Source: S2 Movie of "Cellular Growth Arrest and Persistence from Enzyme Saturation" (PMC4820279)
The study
The authors combine mathematical models with experiments on Escherichia coli using lactose as sole carbon source, and ask how lactose concentration affects growth of populations and of single cells.

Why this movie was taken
It is one of four time-lapse movies at different constant lactose concentrations (0.1, 1, 2 and 50 mg/ml); this one is 1 mg/ml. The cells are lacI− E. coli B REL606 with a chromosomal PlacO1-GFP reporter, expressed constitutively in this strain. They grow in a microfluidic chamber at 37°C with constant perfusion of fresh medium and flow of fresh air, imaged with a 100x oil objective. Single panel, composite: bright field is shown in blue, GFP in green, red fluorescence in red. The authors use GFP level as a growth-rate sensor, taking lower fluorescence as faster growth. The red channel is for propidium iodide, a dead-cell stain (red, or yellow with GFP); Methods say it was perfused at the end of the experiment, and whether the movie includes this is unclear. Dark spots are silicone supports. Frames every 2 min; no clock or scale bar seen.

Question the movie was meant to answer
How do individual cells grow at this lactose concentration, and how similar are they in fluorescence?

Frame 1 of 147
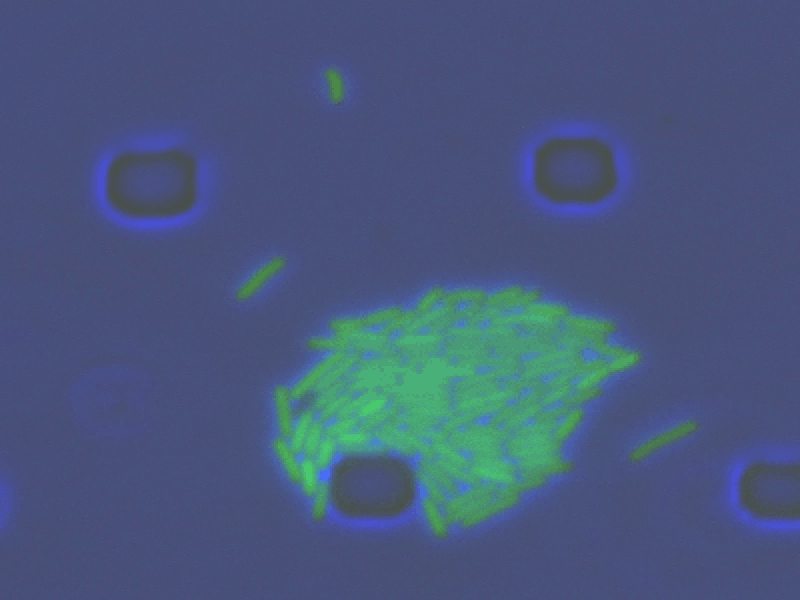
Each rod here is an E. coli cell living on lactose alone. LacY permease imports the sugar with protons, and β-galactosidase splits it into glucose and galactose, which feed glycolysis and biosynthesis. Without the LacI repressor, the lac genes stay on whether or not inducer is present, so differences in growth should not come from cells switching the operon on or off. The GFP reporter, also unrepressed, is made continuously and, being typically stable, is lost mainly by dilution as cells elongate and divide; a slower cell should therefore accumulate more. The experiment asks whether cells held at 1 mg/ml lactose grow alike.

The population has probably already grown for several generations, since a packed, mostly single-layered colony of aligned rods sits around one support, with three separate cells nearby. Essentially every cell carries GFP at broadly similar levels, though a few short rods beside the support are brighter, perhaps because they grow more slowly. The isolated cells look dimmer, but glow from neighbours raises the apparent signal inside the colony, so this need not mean faster growth. A small dark patch near the colony's edge could be a gap or a cell lacking GFP. No propidium iodide signal is evident, but the dye may not be present yet, so viability remains untested.

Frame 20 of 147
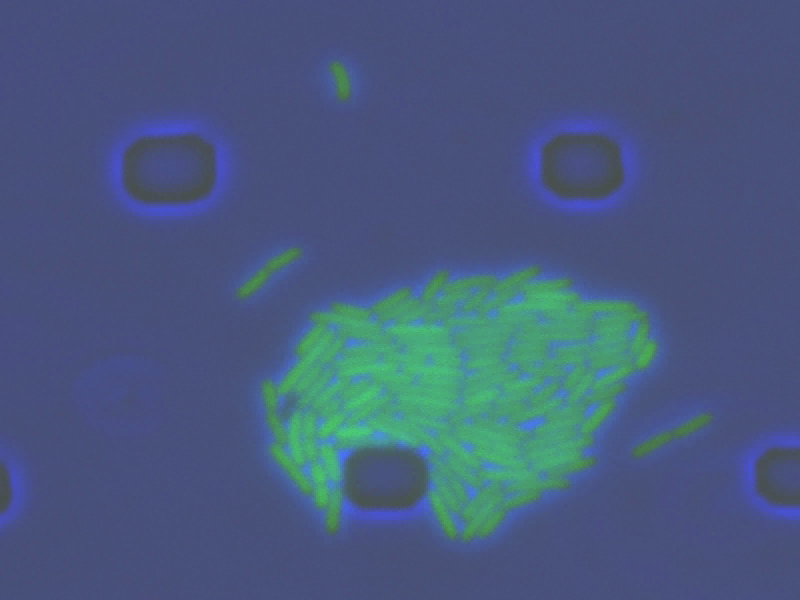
The cells are turning lactose into biomass and advancing through their division cycle, but at unequal rates. Over 38 minutes the longer cell on the distant cell's side of the colony lengthens by about 37%, the one off the colony's tapered side by about 25% and the distant cell by only about 12%, which, if steady, implies doubling in roughly 1.4, 2 and nearly 4 hours. The two longer ones develop a midcell pinch, with GFP thinning there. This fits septation, in which FtsZ directs new wall inward, although separation into daughters is not clear. The shortest, distant cell elongates without a visible pinch, because it is earlier in its cycle, growing more slowly, or both.

The colony gains just over a fifth in area, a doubling time near 2.2 hours, as elongating rods push neighbours outward and away from the support. At the pointed end, rods turn across the tip and blunt it. GFP stays broadly similar, with no obvious bright subpopulation, so synthesis and dilution look roughly balanced; a small focus change precludes a finer comparison. The dark patch persists and travels with the cells around it, making a non-fluorescent, possibly dead cell more likely than a gap.

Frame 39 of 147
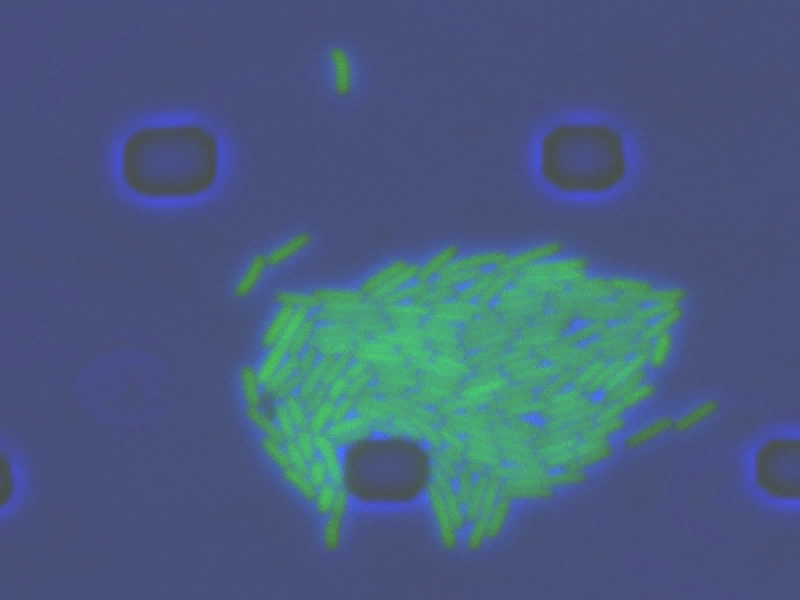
The two longer separate cells have now completed division. The one nearest the colony's tapered side splits first, at about 48 minutes, and the other some 8–14 minutes later. Each pair of daughters sits end to end with a clear gap, and one pair has hinged at its new poles. This confirms the earlier pinches as septa, and wall-splitting amidases probably finished the separation. The families gained only about 10–15% in summed length over 38 minutes, less than before division, and the still-undivided distant cell about 17%.

The colony again expands by just under a quarter, a doubling time near two hours, with edge cells carried outward, so crowded cells are not obviously starved of lactose or oxygen. The distant cell's GFP climbs about a fifth above its starting level, while the pair off the tapered side stays flat; slower dilution would produce that. A few short rods wedged beside the support, and one rod inside the colony, also stand out with more GFP. Slower dilution could explain this, but tilting or overlap could also raise their signal. The non-fluorescent patch persists at the edge; no propidium iodide signal appears.

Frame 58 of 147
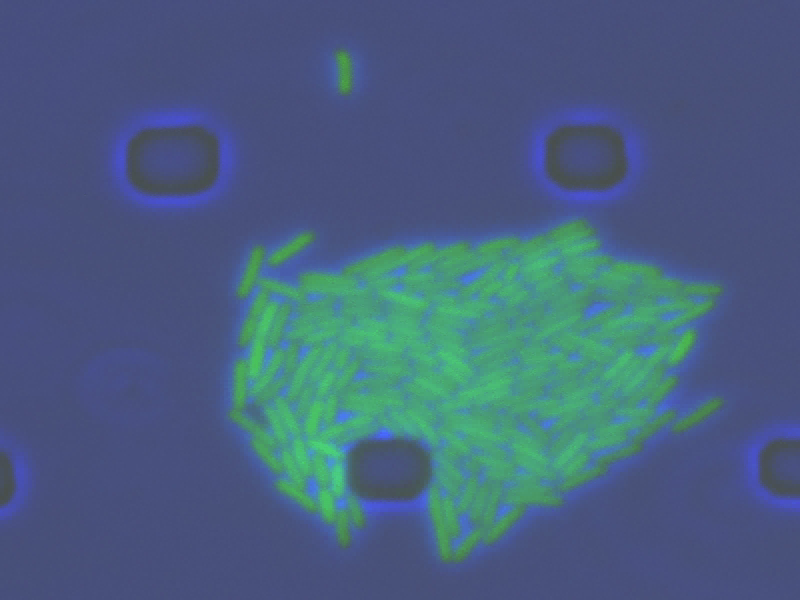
The cells keep converting lactose into biomass, but not equally. The colony and its outliers cover nearly a quarter more area after 38 minutes, implying a doubling time of about two hours, as in the previous interval. The colony has absorbed the nearer daughter of the pair off its tapered side, while the outer daughter lengthened by about a fifth. The other pair gained nearer a tenth together; one member turns as the colony's corner reaches it, probably pushed.

The most distant cell, by contrast, lengthens a little until about 96 minutes, then stops and straightens, ending no longer than it began and showing no pinch, despite open access to medium. Its GFP holds at the raised level it had reached. That suggests a cell-specific slowdown rather than lactose shortage, though slight tilting could hide some lengthening.

In the colony, GFP remains broadly uniform, with brighter cells wedged beside the support and one bright long rod near the margin. Squeezing or slow dilution could explain the former. The non-fluorescent patch shrinks as neighbours close around it; no propidium iodide signal appears.

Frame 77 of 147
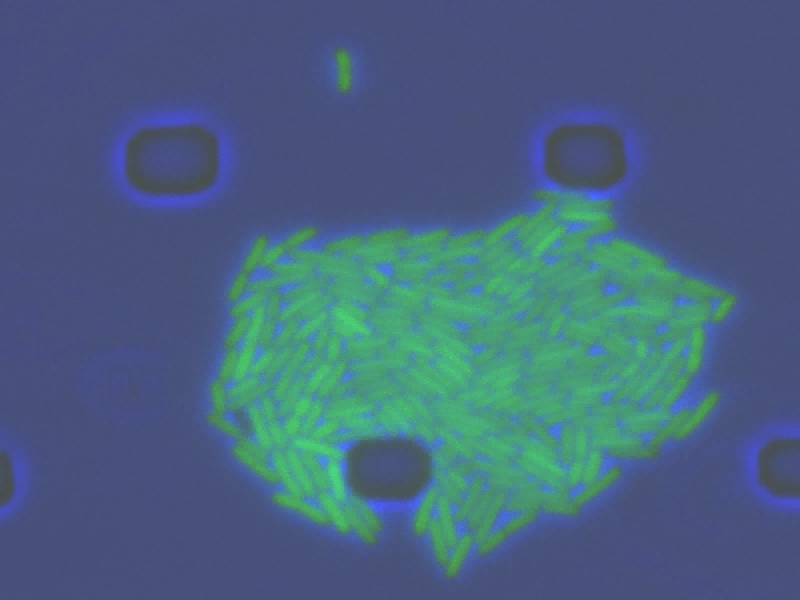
The outlying family on the distant cell's side completes a second round of division. Both daughters born at about 55–60 minutes pinch at midcell and separate into two by about 150 minutes, so one full cycle on lactose took these cells roughly 90 minutes. All the outlying daughters now touch or join the colony's margin.

The colony meanwhile pushes against a second support. Rods at its upper corner touch the obstacle at about 138 minutes, then turn and spread along its face; continued elongation behind them probably forces the turn. The colony covers about 18% more area, so a doubling time of two and a half to three hours fits this interval.

The distant cell again shows no elongation or pinch, strengthening the case for a cell-specific arrest. Its GFP does not rise further. Continued synthesis without dilution should keep raising it, so expression has probably fallen along with growth.

Crowded cells stay broadly similar in GFP, with brighter rods still beside the first support and scattered inside. The non-fluorescent patch persists at the margin and looks rod-like, favouring a cell that lacks GFP over a closing gap. No propidium iodide signal appears.

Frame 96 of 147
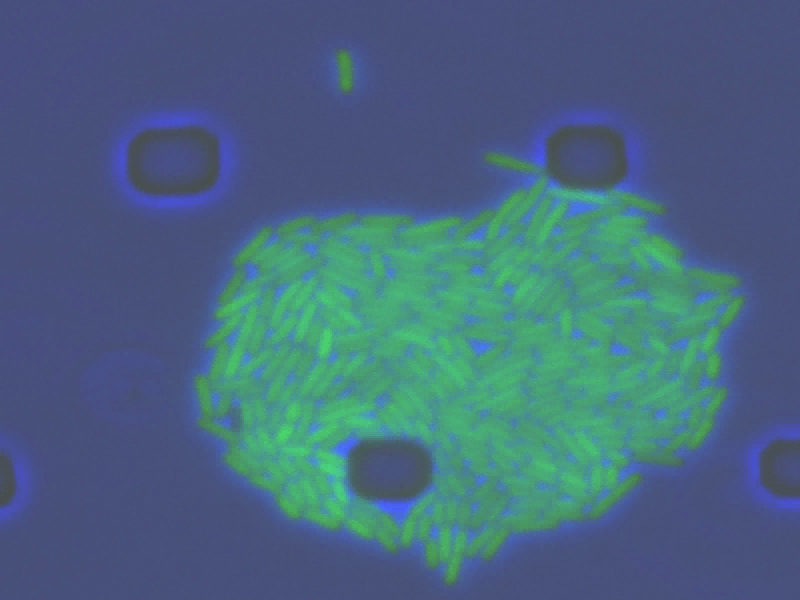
The cells keep growing and dividing, and their elongation pushes the colony around both supports. Below the first support, its two arms meet and enclose a small cell-free pocket; at the second, rods slide along the face, and one is driven out past the corner. On the side away from the dark patch, a bright edge rod splits into two short daughters early in the interval. Near it, the last outlying daughter from the tapered side divides at about 176 minutes, some 130 minutes after its own birth, so cycle lengths differ clearly between families. The colony covers about 16% more area, which implies a doubling time near three hours. Local expansion slows at the rim and in the interior alike, so this looks like a real, shared slowdown and not only closer packing at the centre.

The distant cell again gains no length and does not brighten, consistent with lasting arrest; its viability is still untested.

GFP remains broadly alike among neighbours. One short bright rod inside the colony swings upright yet stays bright and lengthens, so slow growth is not an obvious explanation. The marginal patch is dark where true gaps look bright, which further favours a GFP-lacking cell or remnant. No propidium iodide signal appears.

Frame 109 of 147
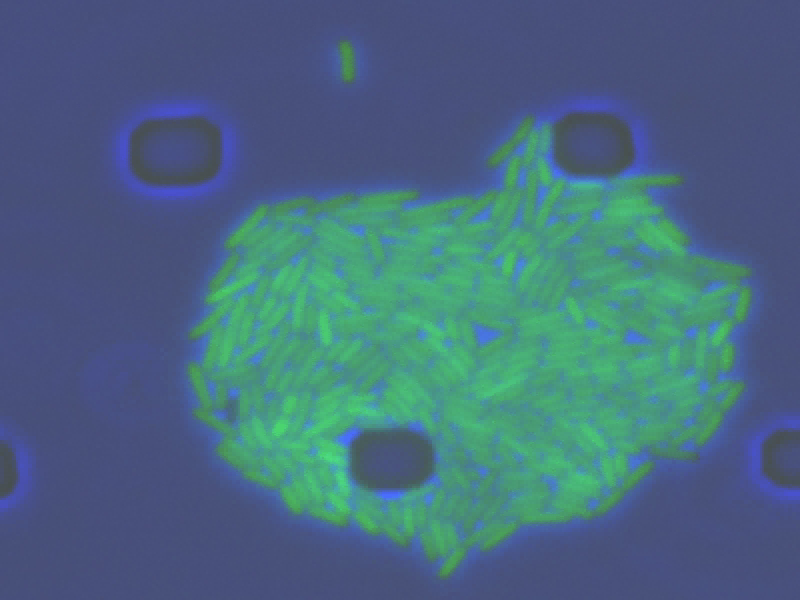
The cells keep pushing outward as they elongate and divide, and the contest with the second support now goes partly their way. A long rod lying across that support's face splits in two at about 202 minutes, and one daughter pivots around the near corner into the file of rods beside it. A second rod at the corner divides at about 206 minutes, and its outer half swings into the space along the support. Within the next ten minutes the support shifts by almost half a cell width away from these rods and the colony, relative to the other supports, so growth pressure has probably flexed the silicone. The outlying cell pivots from sideways to steep as others advance behind it. Below the first support, rods close most of the pocket.

The colony gains roughly 9–10% in area, implying a doubling time of a little over three hours. Gaps inside it take up about the same share as before, so tighter packing does not explain the slower expansion.

The distant cell shows no growth. Crowded cells stay similar in GFP, with the same few bright rods persisting; the dark patch remains, and no propidium iodide signal appears.

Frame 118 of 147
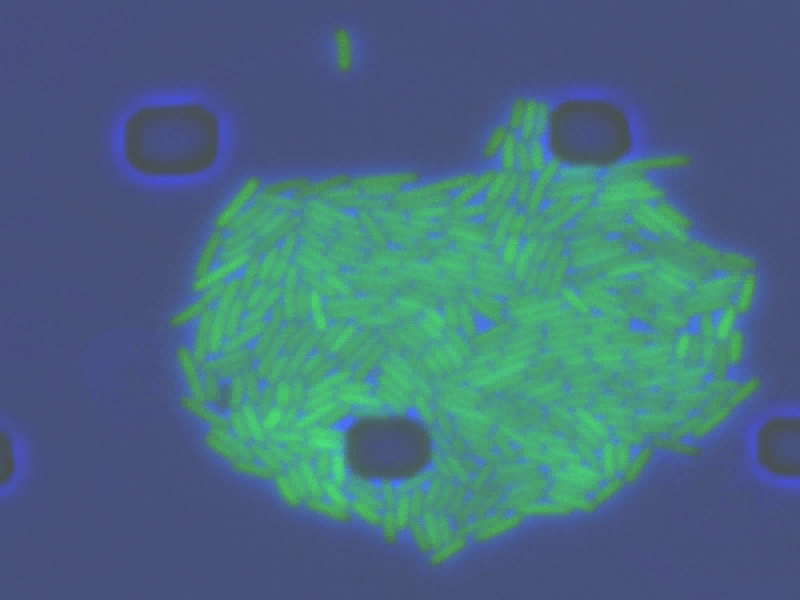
The cells keep growing and dividing at the slow pace of the last interval. Over 18 minutes the colony adds roughly 6–7% in area, again fitting a doubling time of three to four hours, so the slower expansion looks sustained. The outlying rod beside the second support now appears as two short rods hinged at an angle, most likely daughters that separated at midcell. Their neighbours, pushed from behind, line up in a short file along the support. That support shows no further clear shift, so its earlier displacement does not continue as cells move past it, nor does it spring back.

Elsewhere, margin rods advance outward and the long rod at the support's far corner slides out further. Near the opposite margin, upright rods spread apart and one of them divides.

The distant cell has slowly dimmed, by about a sixth since 114 minutes, and has shortened slightly, as expected if it no longer replaces GFP lost to bleaching or turnover. Crowded cells stay broadly similar. The same bright rods persist for many frames, favouring lasting cell-specific differences over momentary overlap, and the upright one inside the colony keeps lengthening, so it is not bright because it stopped growing. The dark patch remains; no propidium iodide signal appears.

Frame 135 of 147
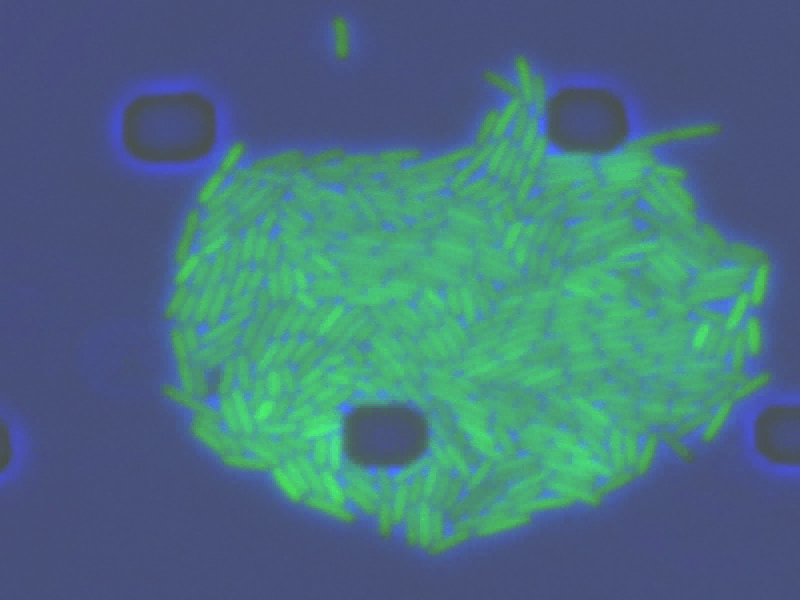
The cells go on growing, slowly, and division continues at the margin and inside. The rod at the colony's corner nearest the third support starts smooth, lengthens, then resolves into two end-to-end segments, a septum splitting daughters apart. Inside, the long-lived bright upright rod also divides at about 242–246 minutes, and one daughter swings aside. Over 34 minutes the colony adds roughly 11–12% in area, so doubling takes about three and a half hours, and interior gaps that cells fill hide a little more growth.

Elongating rods push the file about a cell length farther along the second support, without visibly moving it. Past its side, the leading rods splay apart, probably because neighbours no longer confine them. At its far corner, the long rod slides out and pivots away from the colony. On the opposite flank, slanting edge rods swing into a parallel bundle.

GFP rises by nearly a tenth across the colony, at the rim and inside, as slower dilution would produce, although tilting or stacking could add to it. Two rods already brighter than their neighbours brighten further, gradually, while still lengthening, so slow growth alone does not explain them. The distant cell stays arrested and dim; the dark patch persists, and no propidium iodide signal appears.

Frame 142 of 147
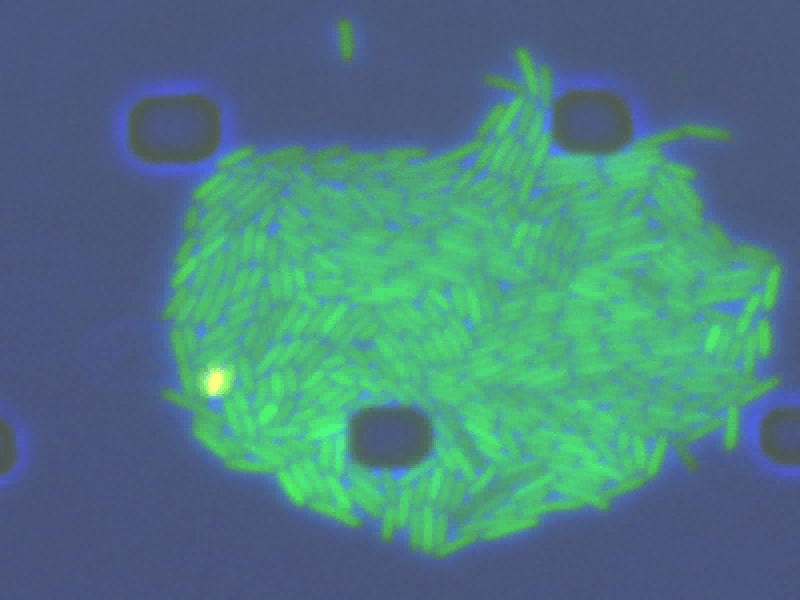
Propidium iodide has reached the chamber and marks one dead cell, exactly where the non-fluorescent patch sat. The dye is normally kept out by an intact membrane and fluoresces strongly once bound to nucleic acid, so this was a permeable cell still holding DNA or RNA, not a gap or empty remnant. A faint trace at 274 minutes nears its maximum by about 280. That timing reports dye arrival and binding, not death: the cell lacked GFP from the start, having probably leaked it long ago. Its yellow tint is not GFP, because the GFP-channel signal appears there only together with the dye, as spectral bleed-through would.

No other cell stains clearly. The distant cell, openly exposed to medium, excludes the dye, so it appears arrested with its membrane intact. The bright rods exclude it too.

The crowd and the background both brighten in the GFP channel as the dye enters, faster than GFP could accumulate at this growth rate, so this is probably an effect of the dye or the new medium. Growth over 14 minutes is slight, but an edge rod on the dead cell's side divides. The long rod beyond the second support bends at a midcell joint, probably at a septum, while the rod nearest the third support swings flat against the margin, perhaps pushed or moved by flow.

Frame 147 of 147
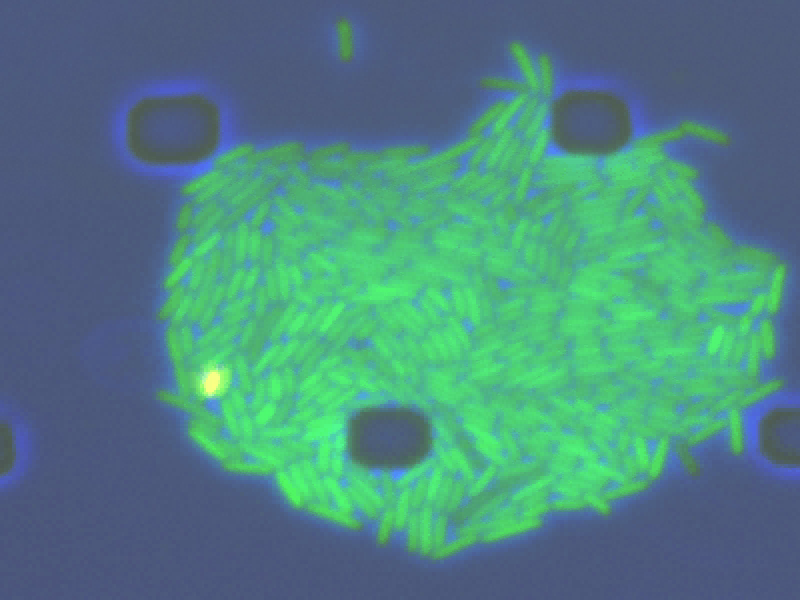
The living cells keep growing slowly with propidium iodide present, so the dye does not visibly halt them. Over 10 minutes the colony's flank on the dead cell's side creeps outward, the leading rods beside the second support spread slightly farther apart, and a bright rod at the opposite margin finishes resolving into two. The total gain is only a few percent, too small to time precisely and inflated by the continued brightening of the field.

The dead cell's stain stays steady, suggesting dye binding is near a plateau, although its centre is too bright to follow; its neighbours carry it slightly outward. No second cell stains, so membrane failure is rare here, although dye access deep in the colony is unproven. The distant cell still neither elongates nor stains.

At 1 mg/ml lactose, then, most cells keep growing with broadly similar GFP, alongside a few brighter rods, one apparently arrested cell and one dead cell. Before the dye arrived, the slowing colony's GFP had risen by about a tenth, in the direction a growth-rate sensor predicts but far less than dilution alone would give if synthesis had stayed constant. The larger rise since then accompanies the dye and cannot be read as slower growth.

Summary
These lacI− E. coli import lactose through LacY permease, split it with β-galactosidase and turn it into biomass. Constitutive GFP is diluted as cells elongate and divide. The GFP-labelled area doubled by about 130 min, tripled by about 240 min and had reached 3.3 times its start before the dye arrived. Its apparent doubling time lengthened from just over two hours to about three and a half, although packing, tilting and gap filling make this approximate.

Two of the three outlying cells divided at about 50–60 min. In one family both daughters divided again about 90 min later; in the other, a daughter took about 130 min. The colony absorbed them all. Elongating rods reached a second support at about 138 min, had moved around it by 190 min, and displaced it by almost half a cell width between about 206 and 216 min, as rods divided and turned beside it. The third outlying cell lengthened early, then stopped at about 100 min.

Propidium iodide first appeared at 274 min, in one cell that had lacked GFP throughout. It was therefore probably dead before recording began; the dye revealed the death rather than timing it. The other cells did not visibly stain.

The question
At 1 mg/ml lactose, most cells grow and divide slowly and have broadly similar GFP, with no distinct bright, slow-growing subpopulation. Exceptions are a few brighter rods, one apparently arrested cell and one dead cell. At least one bright rod kept lengthening and divided, so brightness did not mark arrest.

The movie answers partly. Frames 1, 58, 96 and 135 show sustained colony growth and similar fluorescence; frames 20, 39 and 77 show individual growth and division; frames 142 and 147 show the dead cell. Few cells can be followed individually in the crowd, and neighbours' glow blurs their GFP. As the colony slowed, its GFP rose by only about a tenth before the dye, less than constant synthesis with slower dilution would give, so GFP does not simply report growth here. Overall brightness after about 274 min is not comparable with earlier frames, because the field brightens with the dye.

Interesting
1. The distant cell stopped elongating in open medium and did not stain. Its GFP rose by about a fifth as it slowed, then faded by about a sixth after it stopped. This fits reduced dilution followed by loss of synthesis, with bleaching or turnover no longer replaced. It could be dormancy or early damage with an intact membrane. I am fairly confident of the arrest, less so of the small GFP changes, and not of the cause. Following such cells after a switch to glucose, with a membrane-potential dye, would test recovery.

2. The colony's expansion slowed despite perfusion, at the rim and in the interior alike. That argues against depletion confined to the centre; a shared change in medium, accumulated stress, repeated illumination or mechanical pressure could contribute. I am fairly confident of the slowing, although area underestimates growth if cells tilt or overlap. Varying flow rate, illumination and chamber height would separate these causes.

3. The dead cell kept its place and stainable nucleic acid for over four and a half hours without GFP. Its membrane probably leaked protein while its envelope held together; excessive proton entry through LacY is one possible, untested cause. I am confident of its persistence. Perfusing the dye from the start and comparing lactose with glucose, or permease mutants, would time and test death.

